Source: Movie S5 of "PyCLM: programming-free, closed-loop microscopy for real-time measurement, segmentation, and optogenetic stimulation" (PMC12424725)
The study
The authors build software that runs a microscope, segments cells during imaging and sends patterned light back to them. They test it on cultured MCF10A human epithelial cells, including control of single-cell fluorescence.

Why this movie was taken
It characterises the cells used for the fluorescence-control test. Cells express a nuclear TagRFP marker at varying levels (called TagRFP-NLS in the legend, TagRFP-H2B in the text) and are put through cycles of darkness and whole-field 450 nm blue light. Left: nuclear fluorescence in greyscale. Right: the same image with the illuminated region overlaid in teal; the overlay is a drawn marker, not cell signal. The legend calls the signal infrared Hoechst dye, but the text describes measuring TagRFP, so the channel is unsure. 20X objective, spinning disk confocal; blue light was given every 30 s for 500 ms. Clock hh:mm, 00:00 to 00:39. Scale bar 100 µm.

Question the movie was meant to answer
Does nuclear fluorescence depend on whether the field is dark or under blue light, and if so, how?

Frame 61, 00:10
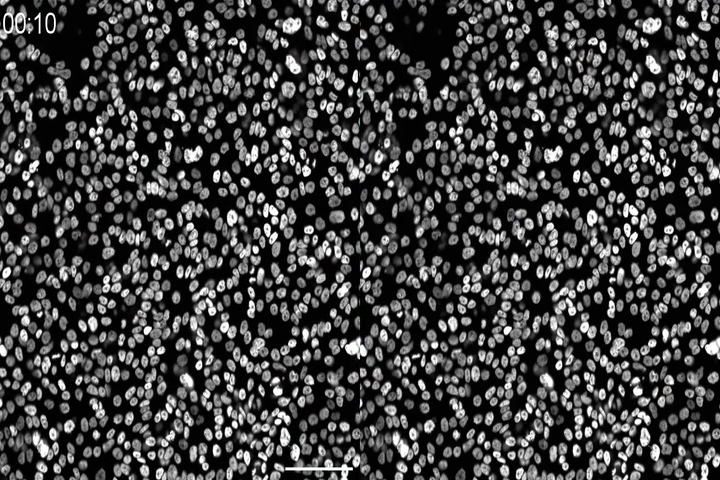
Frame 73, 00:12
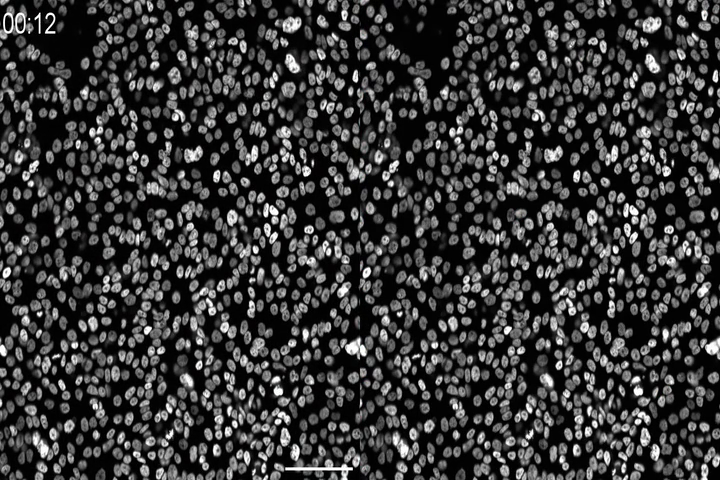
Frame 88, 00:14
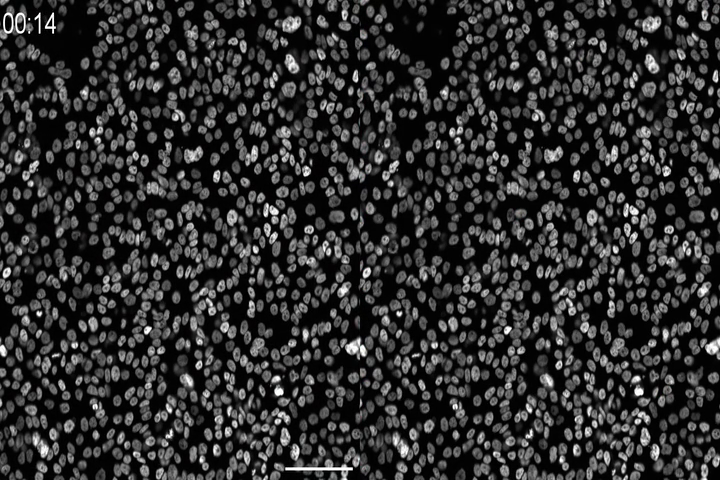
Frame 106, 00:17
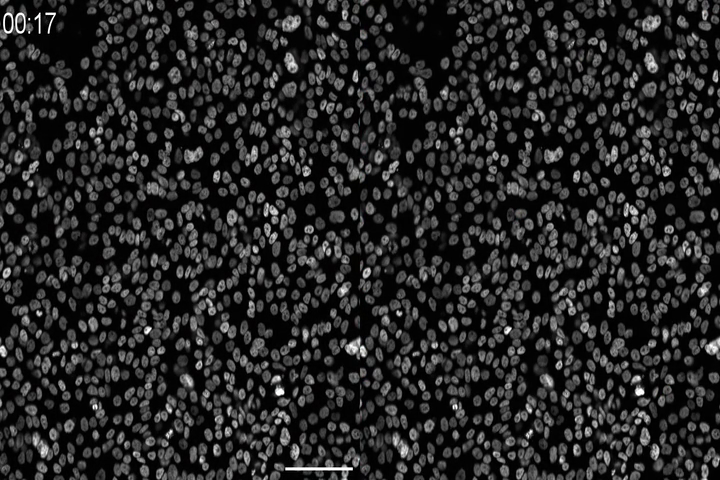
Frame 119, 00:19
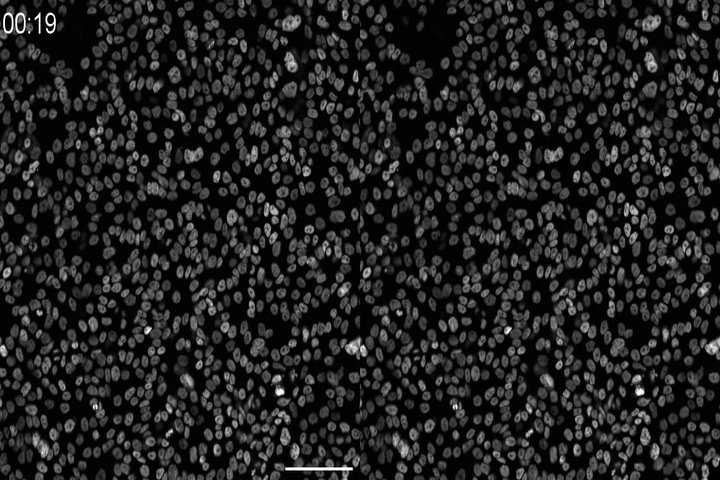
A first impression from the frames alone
The imaging exposures may themselves switch the label off, acting as a hidden second input. Both dark periods show the same slow shared fade, with a half-time of about five minutes, and the image appears to update about every 30 s. That is roughly ten exposures per half-time, so switching off a modest fraction of bright molecules per exposure would be enough. Yellow light is known to switch rsTagRFP off, but whether this label behaves that way is inference. Spontaneous thermal relaxation would give the same curve here. If imaging drives the fade, 'dark' is not a neutral state and the sampling rate sets both the plateau height and the off-rate of the controller.

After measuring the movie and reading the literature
Is the camera light dimming the nuclei?
Red-labelled nuclei fade with a half-time of about five minutes once blue light stops, but every picture was taken on the same 30-second schedule, so the movie cannot show whether time or the camera's own light causes the fade; indirect signs lean towards time.

The test this claim needs, changing how often or how strongly the cells are imaged in the dark, cannot be run on these movies. All three TagRFP movies update every 30 s and their listed imaging settings are identical, so time and exposure number cannot be separated.

What is seen is clear. When blue light stops, the nuclei fade together in 2 of 2 dark periods, with mean half-times of 4.9 and 5.1 min in 506 unsaturated nuclei of 771 segmented. About 6% of the switchable signal goes per interval. The next light period restores it, so this is not net bleaching. The first reader's description holds for this field.

What causes the fade is untested. Two indirect signs lean towards spontaneous relaxation. First, exposure-driven fading should be faster where imaging light is stronger. In the first dark period it is flat: the fitted range of the end-to-start ratio is 0.4% over 436 nuclei, p = 0.86. Averaged over both cycles, off-rate shows no positional pattern (R2 = 0.014, p = 0.51), and a 4% gradient would have been detected. Off-rate also ignores a roughly 20% gradient in nuclear brightness. Second, the dimmest state is the first image, about 31% of peak, lower than after ten minutes of imaged darkness. Movie S6, same field, starts at 0.98 of that level in 614 paired nuclei.

Several results weaken this. The second dark period is not flat when its floor is left free: tile rates range from 0.094 to 0.209 /min. The pattern reverses sign within the period and single images shift by 4-7%, which looks like shading, and the blue-light positive control may share it. The excitation profile is not recorded. Earlier exposures are unknown. Unlit nuclei in S6 and S7 fade more slowly than in S5, which I attribute to stray blue light without a test. The published tail settles above the starting level by eye, which neither simple model predicts.

I put spontaneous relaxation at about 70%, imaging light as main cause at about 17% and a mixture at about 10%; these are judgements.

The paper plots this fade in Fig. 4B and calls TagRFP photochromic. Fig. S2 and the configs add no exposure control. The nearest paper opened reports imaging-light photochromism in mApple; TagRFP photoactivation has been described as irreversible. What remains is a sensible control experiment, not a finding.

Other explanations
Imaging-driven off-switching (545 nm 200 ms at 10%, and/or 638 nm 100 ms at 50%, every loop) as main cause: about 17%. For: time and exposure count are perfectly confounded; 6% per exposure is plausible; mApple shows imaging-light loss reversible by time or blue light. Against: flat off-rate in cycle 1 and dimmest first image, each conditional as stated.

Mixture of both: about 10%. The flatness test would miss a small imaging share.

Irreversible bleaching, about 1%: the second plateau recovers.

Focus, shading or drift as the main cause, about 1%: shading changes are only 4-7% against a roughly 50% fade, and the fade is locked to the light switch.

Hoechst signal instead of TagRFP, about 1%: kinetics match the TagRFP plot in Fig. 4B.

Possible extra, not exclusive: imaging or stray light keeps the label partly ON. The Fig. 4B tail with a free floor settles at 1790 +/- 70 AU, above the 1400 start (eye-digitised). A slower second component fits equally well.

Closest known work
Nearest: PMC12002091 (opened at matching passages). mApple and mLychee lose about 15% after the first 100 ms exposure; mApple's loss was earlier shown to reverse with time or blue light. Same: imaging light dims a red protein and blue light restores it. Differs: other protein, bacteria, and dark time restores brightness there but dims it here.
PMC12424725 (source, opened): same fade plotted as reversible photochromism; cause of the off-step untested.
PMC7160135 (opened at matching passages): TagRFP and TagRFP-T photoactivated by GFP-type excitation in HeLa cells, called irreversible; here it reverses in minutes.
PMC10860143 (opened at matching passages): light-driven bright/dim photocycle of TagRFP-T; no minute-scale dark kinetics in the passages read.
PMC5607329 (opened at matching passages): possible photochromism of mRuby2, similar variation in TagRFP-T; no kinetics in the passages read.
PMC4469896 and PMC13360413 (opened): no matching passage.
rsTagRFP off-switching by yellow light was not found: a recalled lead only.
Left as new: only a numerical off-rate for a plotted curve, and an untested hypothesis.

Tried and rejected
S6/S7 as a natural exposure-interval test: rejected, same 30 s interval and settings.
Comparing unlit rates across movies: S6 loses about 2% and S7 about 1% per step overall, about 4% with few lit neighbours, against 6.3% in S5. Overlay timing and blue spill are uncertain, so not used as a rate test.
Never-lit nuclei in S7 (85 of 957): brightness 57 rising to 62 over six images, no dimming. They start at rest and may get stray light, so this is uninformative about off-switching.
Hoechst movies S1, S3, S4 as excitation profiles: uneven tiles, but confounded by cell density.
Curve shape: both mechanisms give near-exponentials.
Endpoint ratio of images 78 and 60 as a rate map: rejected after a check because of single-image shading.
Searches for TagRFP dark-relaxation kinetics found none.

